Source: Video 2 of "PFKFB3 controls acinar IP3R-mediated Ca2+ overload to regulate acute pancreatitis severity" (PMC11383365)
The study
The authors use mouse models of acute pancreatitis, including an alcohol-related one induced with palmitoleic acid (POA) and ethanol, to test what PFKFB3, known as a regulator of glycolysis, does in pancreatic acinar cells.

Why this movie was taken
It is one of six two-photon movies of pancreatic tissue imaged in the living mouse. The calcium probe Fluo-4 (green, brighter when free calcium rises) was infused backwards into the main pancreatic duct beforehand, and POA or its ethyl ester (POAEE) was injected locally for 20 s. The set includes control (DMSO-treated) mice, mice given the PFKFB3 kinase inhibitor KAN0438757, and mice with pancreas-specific Pfkfb3 knockout. The file does not say which stimulus or group this one shows. Single panel, one field, no labels. Acquisition is stated as 2 frames per s; the interval between the 40 movie frames is not given, and there is no clock or scale bar.

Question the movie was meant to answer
Does the Fluo-4 signal in the pancreatic tissue change over the recording, and if so where, when and by how much?

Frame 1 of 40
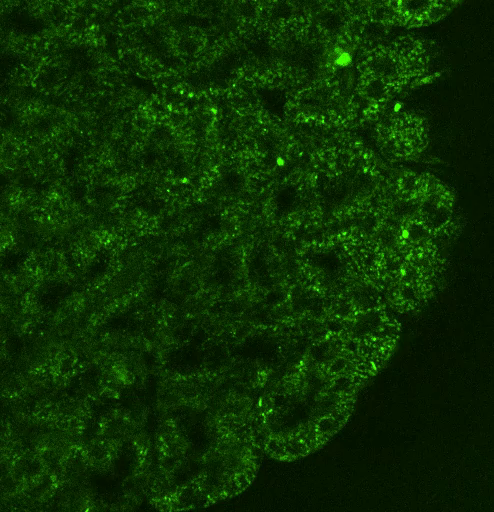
The exocrine pancreas here is a lobule whose rounded acini bulge into the dark space beyond its edge. Each acinus is a cluster of pyramidal acinar cells, with nuclei near the base and zymogen granules packed toward a small central lumen that drains into the ducts. Normally, hormones or nerves trigger brief IP3-driven calcium release from the ER, usually starting at the apical pole, which drives granule exocytosis; ATP-powered pumps then clear the calcium. In other work, POA and its ethyl ester empty the stores and impair mitochondria, so calcium stays high and digestive enzymes activate inside the cell. The experiment asks whether that overload develops here, and whether PFKFB3 contributes.

For now the cells look quiet: Fluo-4 is dim and grainy, and no acinus stands out as uniformly bright. Round dark areas in the peripheral cells are probably nuclei, surrounded by puncta and short threads that suggest dye or autofluorescence held in organelles, perhaps mitochondria, rather than a cytosolic calcium rise. The few intense spots could be damaged cells, immune cells or trapped dye. Weaker signal deeper in the lobule may reflect uneven loading or light scatter. One frame gives no trend, and I cannot tell whether the injection has happened yet.

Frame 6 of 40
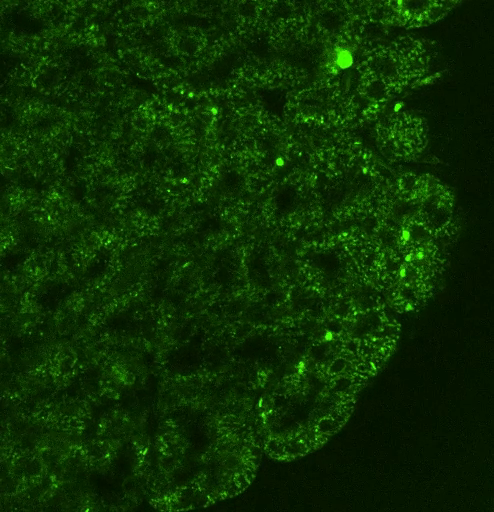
Calcium handling in the lobule now seems to be changing in small, discrete sites, while most acinar cells show no cytosolic rise. In one acinus at the lobule edge, new compact Fluo-4 spots appear beside the existing ones within the first few frames, then brighten and persist. Another emerges in the acinus below, and the large spot near the upper edge becomes bigger, rounder and more intense. Surrounding nuclei and cell borders stay largely in place, so tissue movement alone is a poor explanation, though a slight focus shift could contribute.

The gradual, sustained gain doesn't look like brief secretory spikes. Most spots are smaller than a nucleus, so they could be apical calcium rises, dye gathering in lumens or vacuoles, or parts of injured cells; without a membrane marker I can't tell. Their growth weakens the idea of inert trapped dye, and their fixed positions argue against migrating immune cells. Elsewhere the grainy signal is flat or slightly dimmer, so lobule-wide overload is not visible yet.

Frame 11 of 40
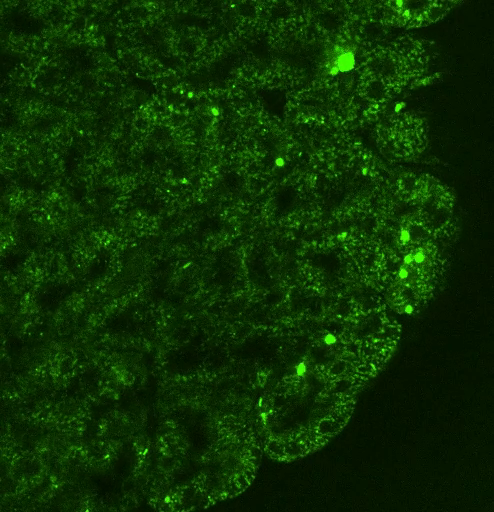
Fluo-4 signal keeps building at the same small sites, with only a first hint of spread through the edge acinus. The cluster there brightens and rounds up, most clearly in the spot nearest the outer margin. A faint spot on that acinus's basal border becomes compact and intense, and in the acinus below, an irregular patch condenses into a bright body by about frame 9. A small new spot appears near the lobule's lower margin. None of these fades, so this is slow accumulation rather than oscillation.

Nuclei beside these sites are still visible as dark areas, but from about frame 9 the cytoplasm and nuclear area of the edge acinus begin to brighten faintly. Free calcium in the cytosol normally reaches the nucleus, so an early, weak cell-wide rise is possible there, while elsewhere one is unlikely. The basal-border spot also fits poorly with an apical or luminal origin for all of them. Calcium-rich vacuoles, membrane blebs or injured-cell fragments are plausible, though unproven; brightness near saturation may exaggerate their growth. The large upper spot now has a brighter satellite and surrounding haze, perhaps local injury. Elsewhere the lobule remains essentially flat.

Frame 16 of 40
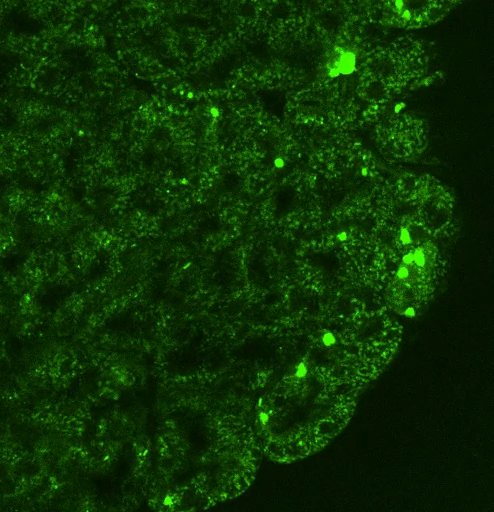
Calcium disturbance in the edge acinus now spreads beyond compact sites into the cytoplasm. The faint earlier brightening becomes, by about frame 14, a smooth Fluo-4 haze between the puncta, strongest around the clustered spots and toward the basal-border spot, and the dark nuclear area there is harder to pick out. A modest, sustained cytosolic calcium rise would fit, as would dye leaking from failing organelles; scattered light from the enlarging spots could add to it. In the large lower acinus, a nucleus near the main bodies also begins to lose its sharp dark outline by frames 15-16, which could be a similar early rise or a slight change of focus.

Within the cluster, the outermost spot grows until it touches its neighbour, as expanding vacuoles, blebs or swelling injured material might. Satellites beside the large upper spot also enlarge and join it. Weaker foci strengthen in other acini: one inside the lobule, one at the side of the large lower acinus and one near the lower margin. So more sites are responding, but most acini still show no general rise.

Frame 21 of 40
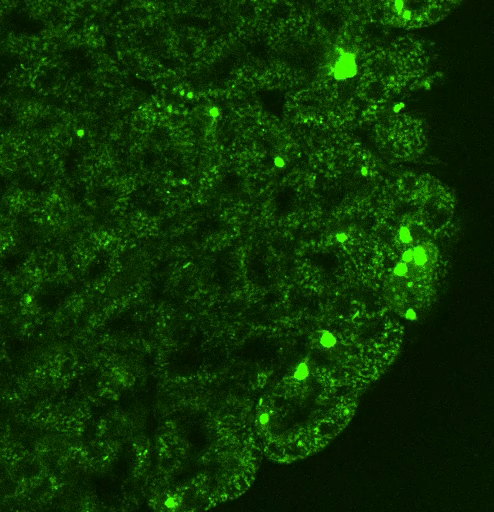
The calcium disturbance is now recruiting separate sites deeper in the lobule, while the edge acinus holds its diffuse Fluo-4 rise. A faint inner pinpoint turns compact and bright by about frame 19, another far from the margin strengthens, and small spots gather near the row of foci in the upper interior. These sites are scattered and most tissue between them stays nearly flat, so cells are probably reaching a local threshold independently, rather than a calcium wave crossing the lobule.

In the edge acinus, the smooth haze persists and one of its small puncta, present from the start, strengthens into a distinct body by frames 18-19. The haze drops near the border with the acinus below, whose adjoining part keeps its punctate texture. Farther inside that acinus, though, the cytoplasm beside one main body is becoming smoother and the nuclear outline there has gone, so a second diffuse rise may be starting away from the shared border. Separate starts favour injury within individual cells or acini over one spreading front, though dye leakage remains possible. The two main bodies of the lower acinus grow by half or more in area, and the upper body and its satellites now form one mass, as coalescing vacuoles or a swelling, dying cell might. No large body recovers.

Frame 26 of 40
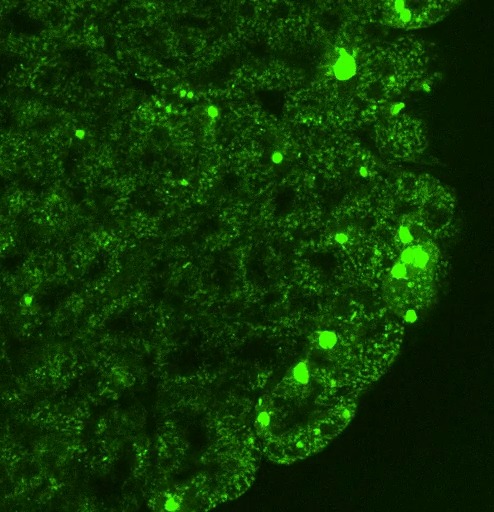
The edge acinus is losing calcium control further: its diffuse Fluo-4 haze strengthens by roughly a quarter above background and stays mostly confined, with small round bodies standing out within it. In its cluster, the middle and outermost bodies expand into each other until only a faint seam separates them by frames 25-26. Swelling vacuoles or blebs would do this, though saturation hides whether their membranes have actually fused.

In the large lower acinus, the two main bodies enlarge and several small foci sharpen along its outer, basal rim. Its rim cytoplasm stays punctate, but beside the main body nearer the edge acinus a smooth haze now fills the cell, including its former dark nuclear area. This resembles the edge acinus's change and so probably represents a second cell-wide rise or dye release. A weaker haze also begins to fill the dark nuclear area next to the lower-margin focus. Faint new foci emerge in an upper edge acinus and inward of the cluster.

One interior focus rounds up and shifts by part of its width while nearby tissue moves much less, so my argument against motile immune cells does not cover that site. Most interior acini change little, and no large body clearly recovers.

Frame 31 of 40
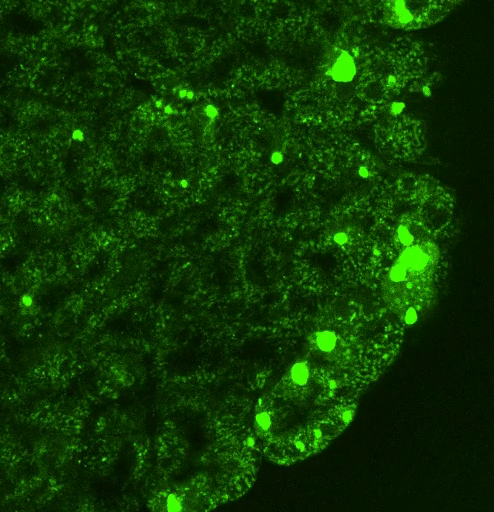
The edge acinus keeps building up signal both at its injured core and in the cytoplasm around it. In its cluster, the middle and outermost bodies lose the last seam between them by about frame 27, and the inner body becomes fully joined by frame 31, leaving one continuous mass. Coalescing vacuoles or swelling blebs would do this, as would separate bodies that enlarge and overlap in saturated signal. The surrounding haze climbs by a further fifth or so above background, and the former dark nuclear area brightens with it. The acinus is therefore still gaining rather than clearing its presumed calcium load.

In the large lower acinus, the main bodies swell and the basal-rim foci brighten. The haze beside the main body nearer the edge acinus strengthens toward the acinus's own cytoplasm more than toward the lobule interior; scattered light should spread more evenly, so a cell-wide rise or dye leak there is now likely. Rim cytoplasm remains punctate, so it does not yet involve the whole acinus. A cell beside the lower-margin focus also fills with haze across its nuclear area. Elsewhere, previously faint foci strengthen, notably in the upper edge acinus and just beside the large lower one. The response grows mostly at established sites, with no wave crossing the lobule and no large body recovering.

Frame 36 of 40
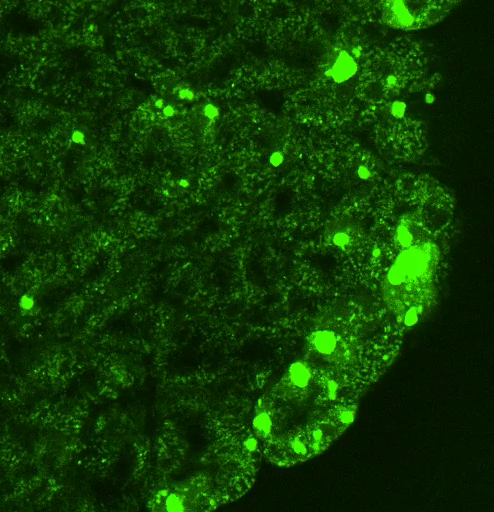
The lobule is still accumulating calcium-probe signal around established injury sites, with little sign that cells are restoring calcium balance. In the edge acinus, the joined core expands smoothly and the haze around it gains about another quarter above background; the basal-border body gains a small satellite. Continued vacuole swelling or blebbing would fit, as would dye concentrating in dying material, but saturation hides the core's true calcium change.

In the large lower acinus, an inner focus lengthens into a two-part body by about frame 34, and the basal-rim foci enlarge. The haze beside the upper main body brightens further and reaches more of the cytoplasm, while the outer rim stays punctate, so the rise now covers part of this acinus rather than all of it. Near the lower margin, small new foci appear around the existing body and the haze across the neighbouring nuclear area deepens, again favouring several local starts over a travelling wave.

One small focus at the upper lobule edge shifts farther than its neighbours, beyond the slight tissue drift. It is probably loose debris or a motile cell rather than a fixed acinar structure.

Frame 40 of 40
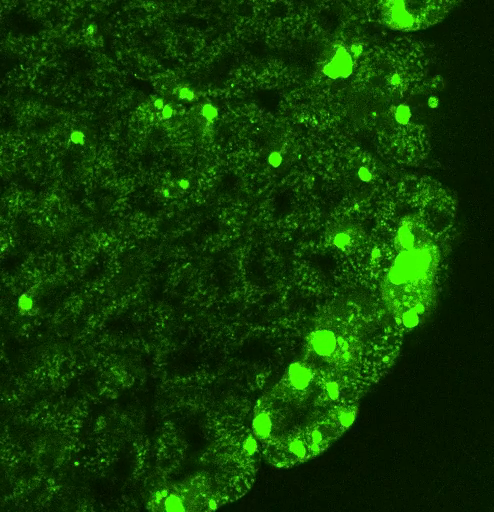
The lobule ends with its calcium disturbance unresolved and still growing. The edge acinus's diffuse Fluo-4 rise keeps strengthening, and its upper body now touches the joined core. Small round bodies stand out more clearly in the haze, and the basal-border satellite rounds up. In the large lower acinus, the main body nearer the edge acinus gains a cluster of small satellites, as new vacuoles or blebs might form, and the haze around them is now the second strongest in the lobule. It fades across the punctate outer rim rather than filling the whole acinus. The cell beside the lower-margin body also remains hazy across its nuclear area.

At the upper edge, several foci shift outward together while the large mass inward of them moves the other way, and the tissue between becomes smoother and dimmer. Local swelling or a focal change could explain this, so my debris-or-motile-cell reading of the small edge focus is weaker. That focus looks mottled but grows and brightens, so it gives no sign of calcium recovery.

Overall, the movie shows slow, focal, lasting gains with diffuse rises in the edge acinus, part of the large lower acinus and a lower-margin cell. Without the treatment group, it cannot show whether PFKFB3 contributes.

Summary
Pancreatic acinar cells normally release calcium in brief apical pulses to drive enzyme secretion, then pump it away; in isolated rat acinar cells, POA causes a robust, irreversible calcium overload with ATP loss and necrosis, and POAEE a smaller one (PMC4156068). In this lobule, Fluo-4 signal accumulates slowly at scattered sites. At frame 1 most acini are dim and punctate, with only a few bright foci. By frames 6-11 compact foci appear or brighten in the edge acinus and the large lower acinus. A smooth haze begins faintly in the edge acinus around frames 9-11, is plain by frame 14 and keeps strengthening to the end, consistent with a cell-wide calcium rise or dye leaking from organelles. By frame 21 separate sites deeper in the lobule respond, without a travelling wave. From about frames 15-26 similar haze develops in part of the large lower acinus, and from about frame 26 in a cell at the lower margin. By frames 27-31 the edge acinus's central foci become one saturated mass. By frame 40 established foci are larger, satellites surround several, and no large body has recovered. Vacuole swelling, blebbing or cell death would fit, but none is proven. Times are frame numbers only.

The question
Yes, the signal changes, mostly along the lobule edge, from the first few frames to the last. Counted at one fixed brightness level, bright foci rise from 4 at frame 1 to 13 at frame 11, 18 at frame 21, 29 at frame 31 and 36 at frame 40; their combined area grows about 33-fold and is still growing at the end. The two main bodies of the large lower acinus become roughly three times wider between frames 11 and 40, though saturation inflates this. Whole-tissue mean signal rises by about a third. Much of the interior between foci is flat until about frame 12, then rises slightly, by roughly a tenth above background, which scattered light could partly explain; only a small deep patch dims. Diffuse rises are clearest in the edge acinus. The calcium change itself cannot be measured, because foci saturate and Fluo-4 is uncalibrated. Of the paper's other five movies, three show similar growing foci over 40 frames and two show almost none. Without injection time, stimulus or group, neither cause nor PFKFB3's role can be assigned.

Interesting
First, the brightest signal sits in rounded bodies that grow, including one at a basal border. In other work, pancreatitis inducers produce large endocytic vacuoles that can rupture or fuse with apical or basal membrane (PMC6023832), and expanding blebs in a cancer cell line hold raised calcium (PMC7817837). I am confident that the bodies grow, unsure what they are. A membrane label, a calcium-insensitive dye and lower detector gain would help separate these.

Second, haze arises in at least three separated places and in the large lower acinus starts away from the border with the edge acinus. This could mean that cells or acini fail independently after a shared exposure rather than passing injury between acini. Confidence is high for separate sites, low for the mechanism. Gap-junction blockade with a cell-death dye such as propidium iodide would test it.

Third, puncta and dark nuclear areas blur where haze develops, while interior puncta away from foci keep their contrast. Dye may be leaving organelles such as mitochondria as calcium rises, though a focus shift could contribute. A rod-like deep focus brightens by about frame 12 and then fades, showing that not every bright spot lasts; it lies near the dimming patch, so focus change is likely. Laser damage also remains possible, but the two nearly quiet movies suggest that scanning alone need not produce foci, if laser power was comparable. Mitochondrial-potential imaging, z-stacks and unstimulated controls at several laser powers would test these.

